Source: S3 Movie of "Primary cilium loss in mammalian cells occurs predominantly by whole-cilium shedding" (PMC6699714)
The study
The authors use long-term live confocal imaging of cultured mouse kidney cells (IMCD3, inner medullary collecting duct) to follow individual primary cilia when serum-starved cells are given serum again, which prompts them to re-enter the cell cycle.

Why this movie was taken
It is one of several example recordings of single cilia. The cells were serum-starved for 24 h, then stimulated with 10% serum. They stably express SSTR3::GFP (green), a plasma membrane marker enriched in the ciliary membrane, and, according to the text, mCherry-PACT (red), a centrosome marker used to locate the basal body. The axoneme itself is not labelled. Apically facing cilia were chosen. Confocal stacks (0.5 µm slices) are shown as a single-panel 3D rendering, cropped in space and time around one cilium; the view appears to be from the side. One stack every 90 s; the printed clock runs from 0:00:00 to 0:34:30. The clock may not start at serum addition. Scale bar 3 µm.

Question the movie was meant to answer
How do the length and appearance of a single cilium behave over time after serum stimulation, and on what timescale does any change occur?

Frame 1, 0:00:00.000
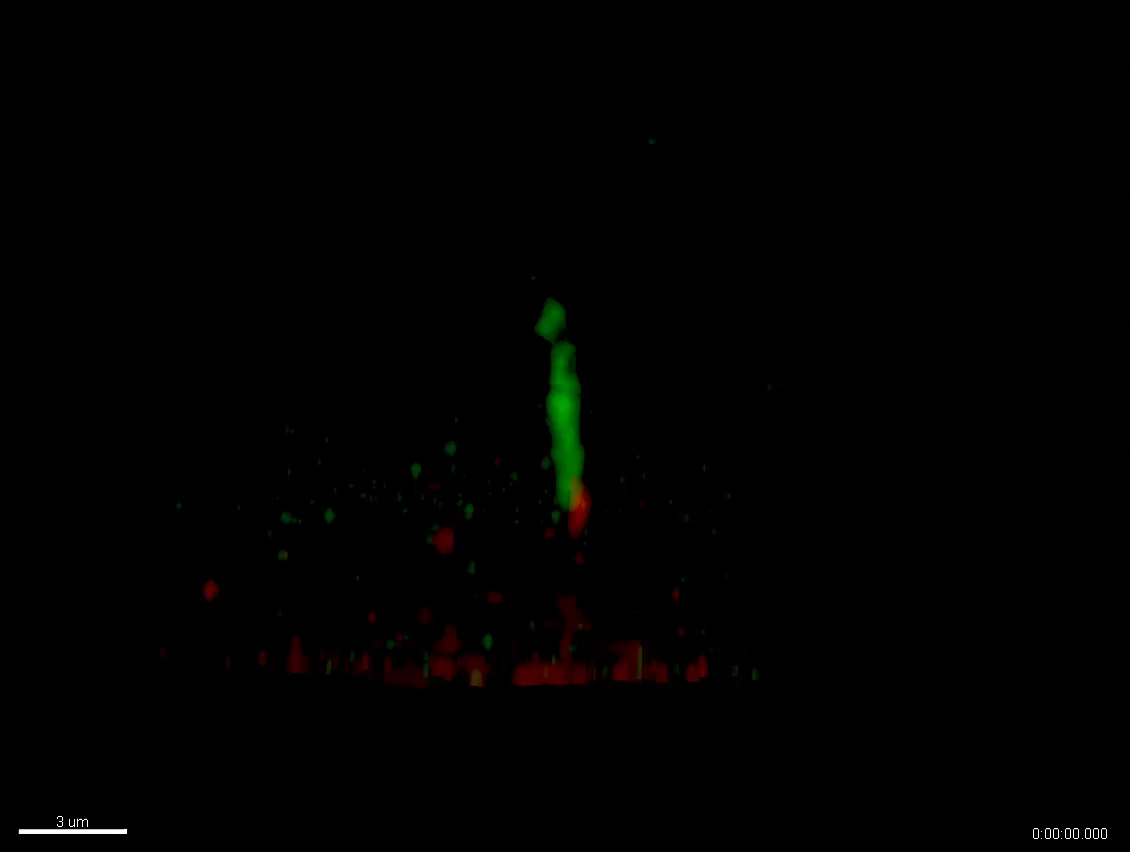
This kidney collecting duct cell carries a single primary cilium, a non-motile antenna that would project into the tubule lumen. A microtubule axoneme, unlabelled here, grows from the basal body (the mother centriole docked at the cell surface) and is sheathed in membrane enriched in receptors such as SSTR3. Intraflagellar transport carries building material to the tip, and the transition zone at the base limits what enters and leaves. Serum starvation favours ciliation. Serum prompts cell-cycle re-entry, when the cilium is generally lost and the centrioles are freed for spindle poles. The movie asks whether it shortens gradually by resorption or goes some other way, such as by shedding.

At this point the cilium is still fully assembled: SSTR3::GFP fills an upright shaft about 4.5 µm long, with mCherry-PACT at its foot marking the basal body. A further piece of ciliary membrane, about 1 µm long, sits slightly offset beyond the shaft, bringing the total to nearly 6 µm. It may be a constricted or bent tip, or a vesicle budding off, but sway between slices could also produce the break. The small SSTR3 puncta around the base are probably vesicles or patches of cell membrane; the deeper mCherry signal is not obviously centrosomal.

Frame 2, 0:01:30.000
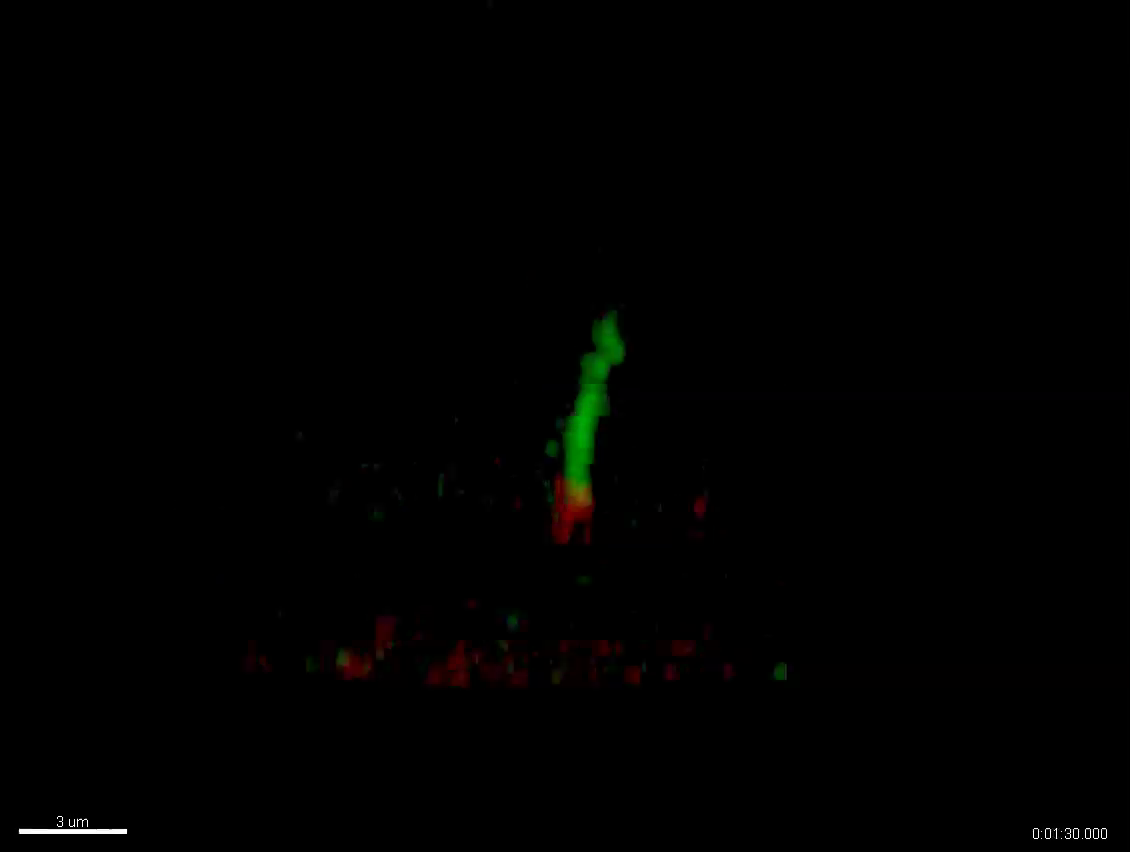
The cilium keeps essentially its full length over these 90 s, at about 5.5 µm against nearly 6 µm before, a difference within what tilt and 0.5 µm slices could produce. It pivots about its anchored base, so the shaft now leans and the tip lies to the opposite side. A primary cilium has no motility machinery of the kind that beats, so fluid movement or shifts of the cell surface probably swing it passively.

The distal piece of SSTR3 membrane now joins the shaft through a kink. This weakens the earlier idea of a separate budding vesicle and favours a flexible or constricted tip, although a bud still attached by a neck is possible.

The mCherry-PACT signal stays at the foot, so the basal body remains docked. It looks broader and forked, perhaps because the second centriole is coming into view, but the rendering is too coarse to tell. Neither resorption nor shedding is evident yet.

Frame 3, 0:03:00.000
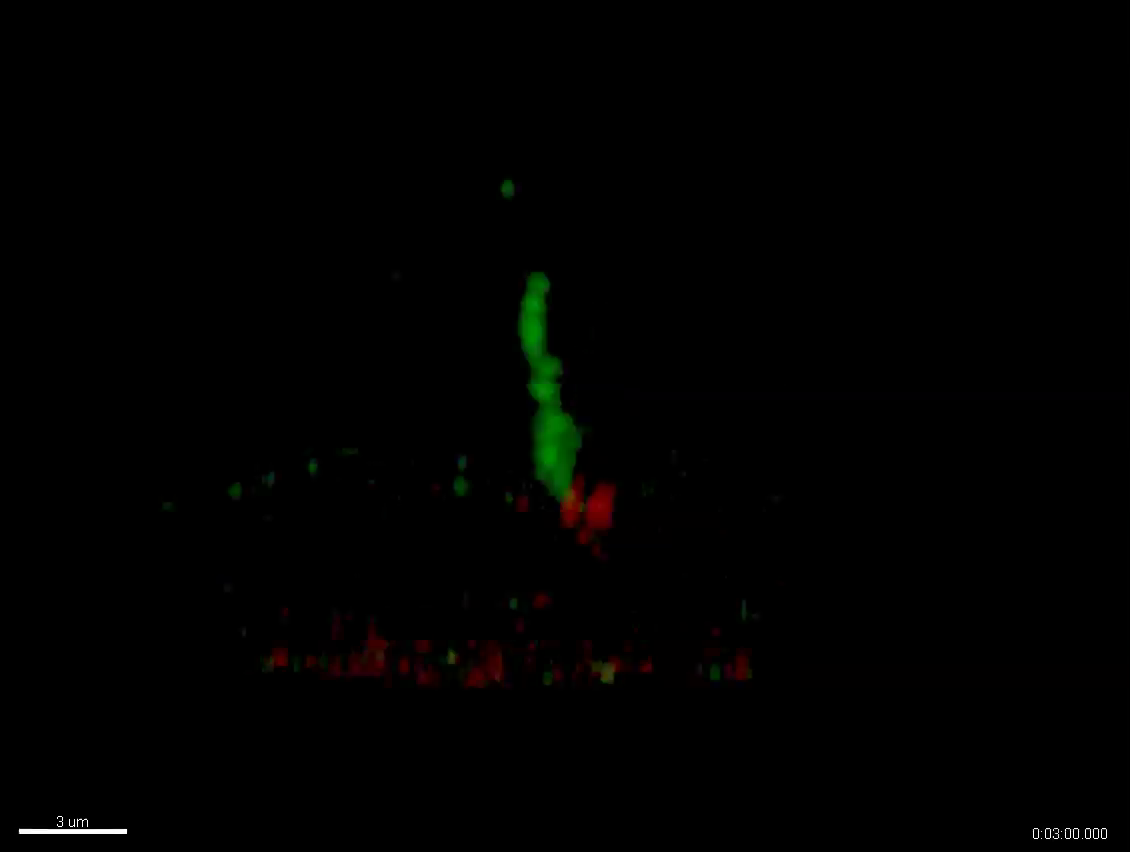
The cilium is still not shortening: its SSTR3 membrane now runs about 6.3 µm from base to tip. The apparent gain over 5.5 µm more likely reflects a change in tilt or bend than growth, since intraflagellar transport would hardly add most of a micron of axoneme in 90 s. The shaft has swung to lean the other way and stays continuous through its kinks, further weakening the idea that the distal piece was pinching off. Its lower third looks wider, which could be swollen or folded membrane, or simply sway during the stack.

A small SSTR3 punctum now lies about 2 µm beyond the tip. In other work, ciliated cells release receptor-bearing vesicles from the tip, so this may be one, but no budding was caught and the cilium lost no measurable length; a drifting membrane particle is equally possible.

The mCherry-PACT signal resolves into two bodies under 1 µm apart, supporting a basal body with its daughter centriole alongside. The cilium remains anchored at one of them.

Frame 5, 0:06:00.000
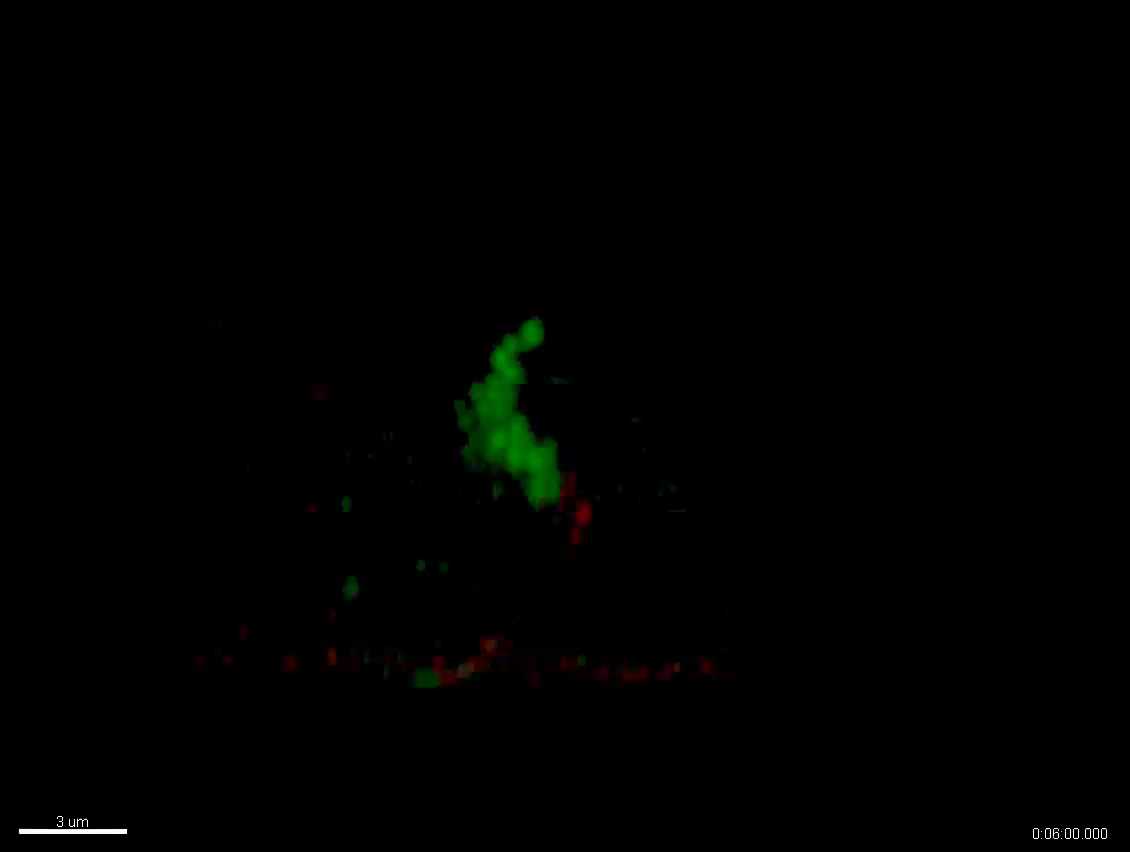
The cilium stays attached and has bent sharply, with no clear loss of length. Its SSTR3 membrane traces about 5.5 µm along the curve, against 6.3 µm before. Bending toward or away from the viewer could hide that difference, so this is not yet evidence of resorption.

The shaft first formed a slender S-curve, then folded the other way, leaning out from its base and hooking back at the tip. The wide lower third noted earlier disappeared in the slender phase, so it was probably sway during the stack rather than lasting swelling. The middle is now about 2 µm wide with a ragged outer edge. Movement between slices may again explain this, but folded or ballooning membrane, or a locally weakened axoneme, is possible; the unlabelled axoneme cannot settle it.

The punctum beyond the tip is gone, having probably drifted away, so tip release remains unproven. The mCherry-PACT signal is dimmer but still beside the foot, so the basal body probably remains docked.

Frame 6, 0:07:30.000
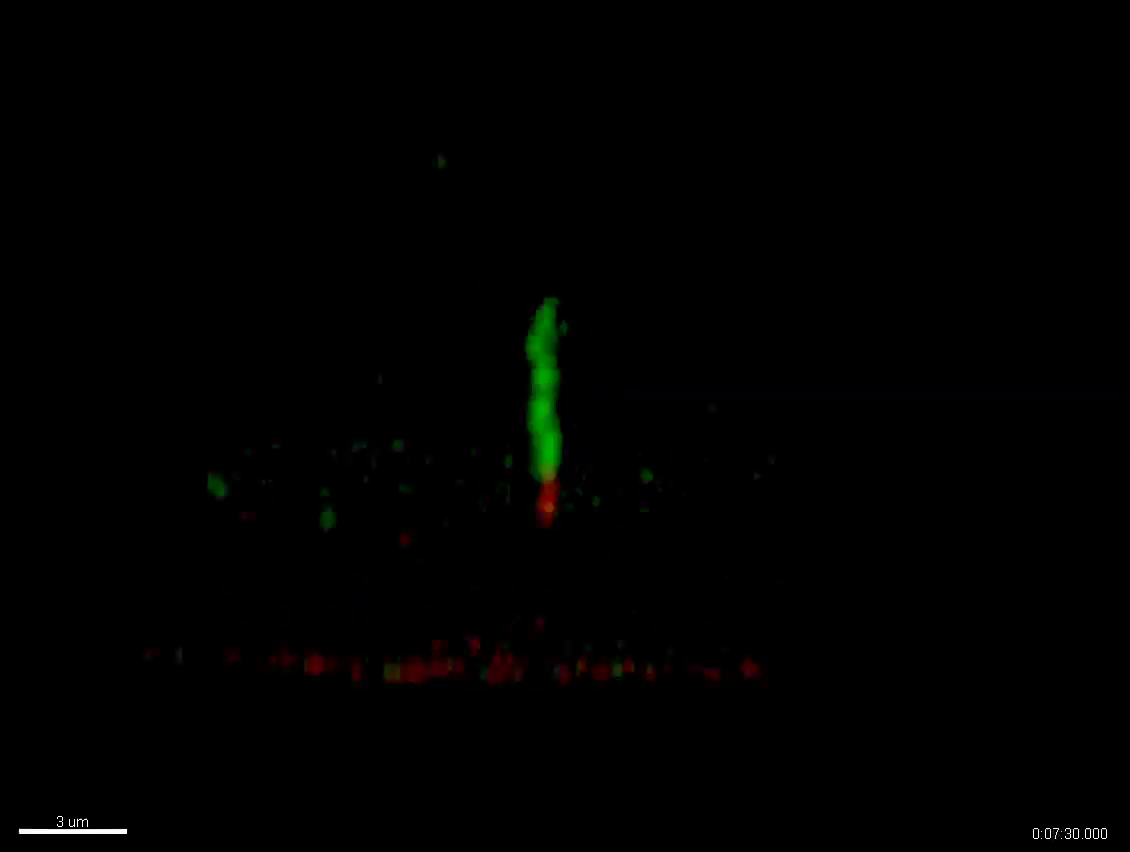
The cilium has sprung back from its sharp bend to a slim, nearly straight shaft within 90 s, still seated on its basal body. An intact axoneme is elastic and would recoil like this once the deflecting force eased. The SSTR3 sheath is again about 0.8 µm wide along most of its length, so the ragged, 2 µm-wide middle was probably sway during the stack; lasting ballooning or a collapsed axoneme now looks less likely.

The shaft measures about 5 µm, the shortest so far. Slow resorption could have begun, but tilt toward or away from the viewer and the 0.5 µm slices could account for the difference, so no shortening is established. A faint SSTR3 speck beside the tip is too small to call a shed vesicle.

The mCherry-PACT signal is brighter again and lies directly beneath the shaft, so the earlier dimming did not last. It is about 1.3 µm long, consistent with mother and daughter centrioles stacked or blurred in depth.

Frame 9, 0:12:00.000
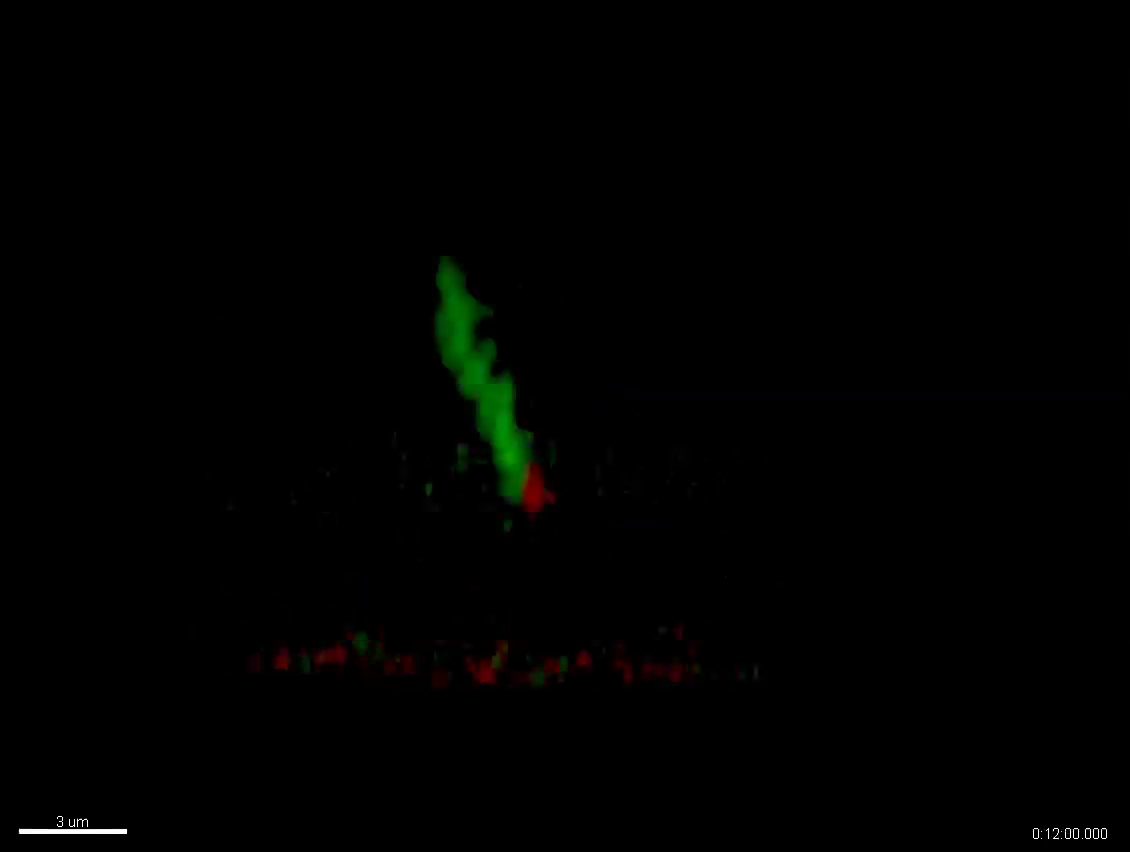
The cilium is still intact and anchored, and the possible resorption raised at 7:30 now looks unlikely: its SSTR3 membrane spans about 7 µm, the longest so far. The apparent length rose steadily from about 5 µm over 4.5 min, but axoneme growth this fast is implausible, so the earlier shaft was probably foreshortened by leaning toward or away from the viewer. Sway during the stack may add to the present value, since the sheath looks broader, dimmer and stepped.

Partway through, the distal micron or so bent sharply aside, joined to the shaft by a narrow neck; the cilium then swung to the opposite side with no measurable loss. This again favours a flexible tip over a shed bud. In other kidney cilia the axoneme loses microtubules distally, which could make the tip more pliable.

The mCherry-PACT signal now lies beside the foot, opposite the lean, consistent with pivoting over a docked basal body.

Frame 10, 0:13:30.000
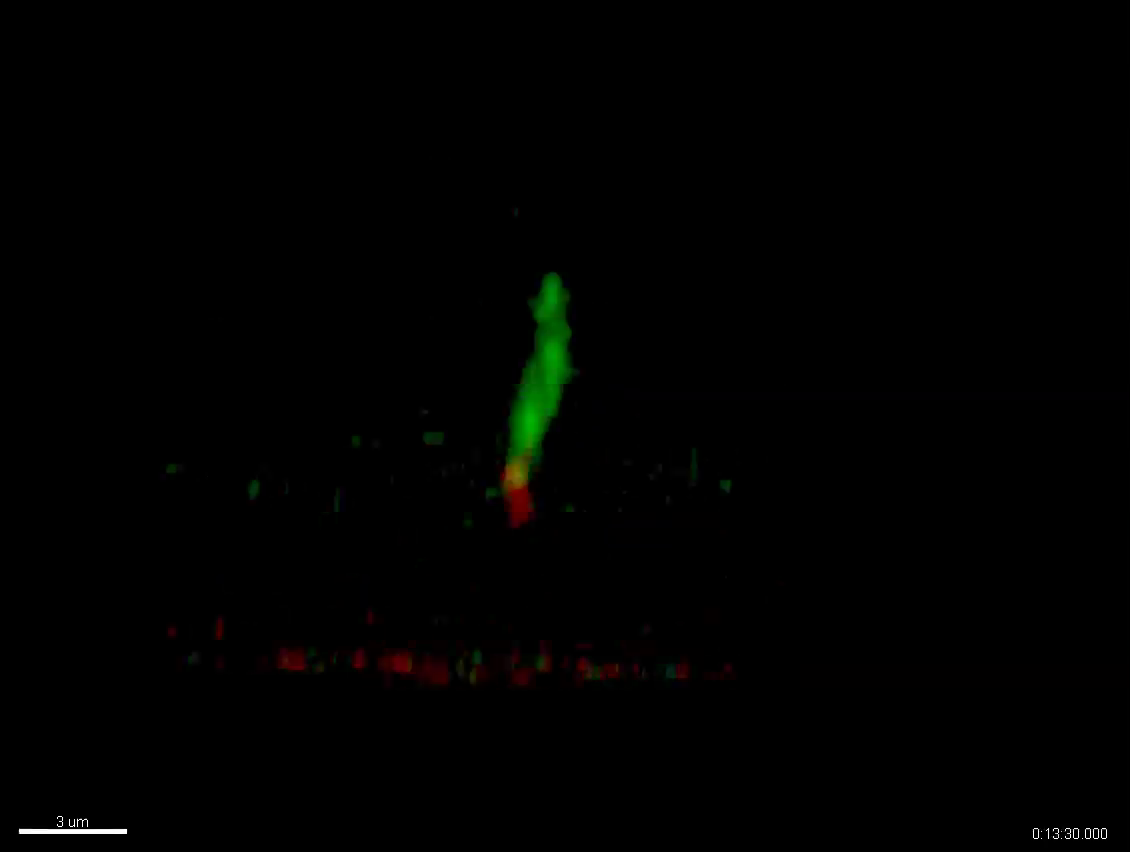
The cilium remains whole and anchored, and within 90 s it has pivoted back across the vertical to lean gently the other way. Its SSTR3 membrane spans about 6 µm, against 7 µm before. That falls within the 5 to 7 µm scatter seen so far, so this is probably changing tilt plus sway during the stack rather than resorption. The sheath is also smoother and brighter in its lower half, so the stepped outline at 12:00 was probably motion rather than membrane damage. The distal micron stays continuous with the shaft, and the very faint speck beyond it is too weak to count as a released vesicle.

The mCherry-PACT signal now sits in line with the shaft and extends nearly 2 µm. Its upper part overlaps the SSTR3 foot and its lower part lies deeper, as expected if the basal body is docked with the daughter centriole beneath it. Axial blur could exaggerate both the length and the overlap, so this does not show that centrosomal material has entered the cilium.

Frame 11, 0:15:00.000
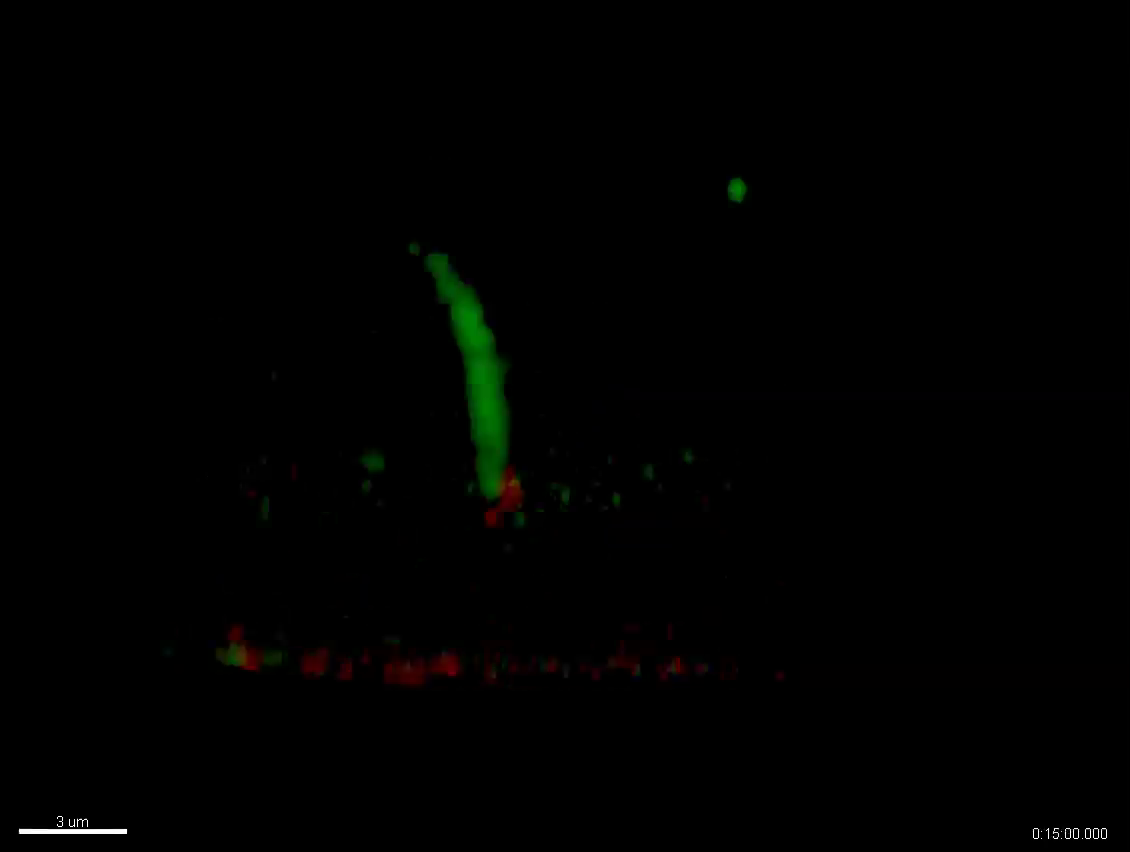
The cilium is still fully assembled and anchored, and in 90 s it has swung back across the vertical into a smooth arc. Its SSTR3 membrane traces about 6.9 µm, against 6 µm before, so the gain is probably again tilt rather than growth, and there is no sign of resorption. The even curve, without the earlier kinks, is what an elastic axoneme clamped at its base would form under gentle sideways drag. The sheath narrows over the distal micron or so, consistent with a thinner, more pliable tip.

A bright SSTR3 particle, about 0.5 µm across, has appeared more than 8 µm from the tip. It could be a vesicle released by this or another cilium, or drifting membrane; this cilium lost no measurable length and no release was seen. The tiny speck beside the tip is equally ambiguous.

The mCherry-PACT signal now lies beside and beneath the foot with little overlap, so the overlap at 13:30 was probably blur or viewing angle. Two parts are again discernible, consistent with a centriole pair.

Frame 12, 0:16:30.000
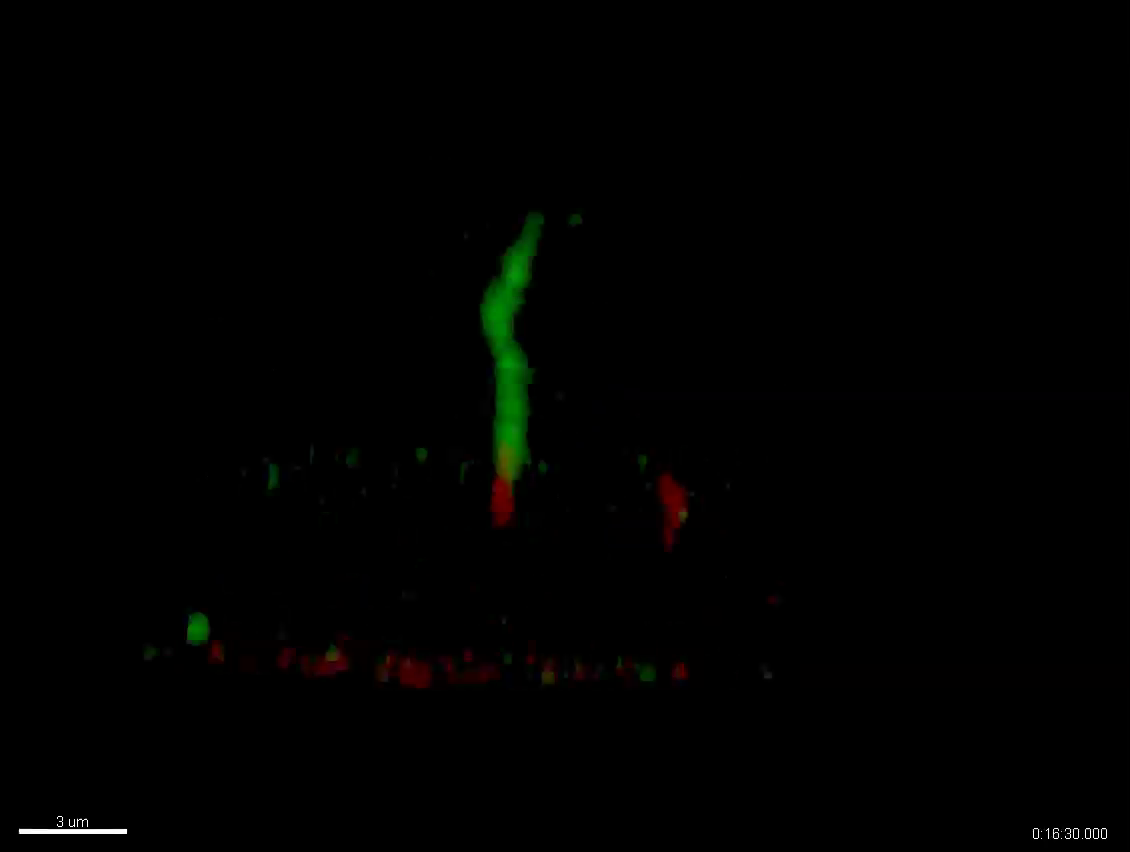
The cilium is still whole and anchored, and the smooth arc has become an S-bend: the lower half stands upright, the middle bows to one side and the thin distal part crosses back over. Along this curve the SSTR3 membrane traces about 7.5 µm, against 6.9 µm. Changing tilt or sway during the stack can explain the gain, and nothing suggests resorption. A speck lies about 1 µm from the tip, but its release was not seen. The distant particle has gone from above the cell, while another of similar size, about 0.65 µm, now lies roughly 4 µm deeper than the foot and 9 µm to its side. The two cannot be linked across 90 s, so this could be the same drifting membrane or an unrelated vesicle.

The basal mCherry-PACT signal again overlaps the foot, as at 13:30, so this overlap comes and goes with the cilium's tilt or blur.

A second mCherry-PACT body, about 2 µm long, has appeared some 4.7 µm away at similar depth. It may be a neighbouring cell's centrosome moving into the crop, or an aggregate. The daughter centriole separating from the basal body is possible, but the basal signal is not clearly reduced, and such a move would need about 3 µm/min. One frame cannot decide.

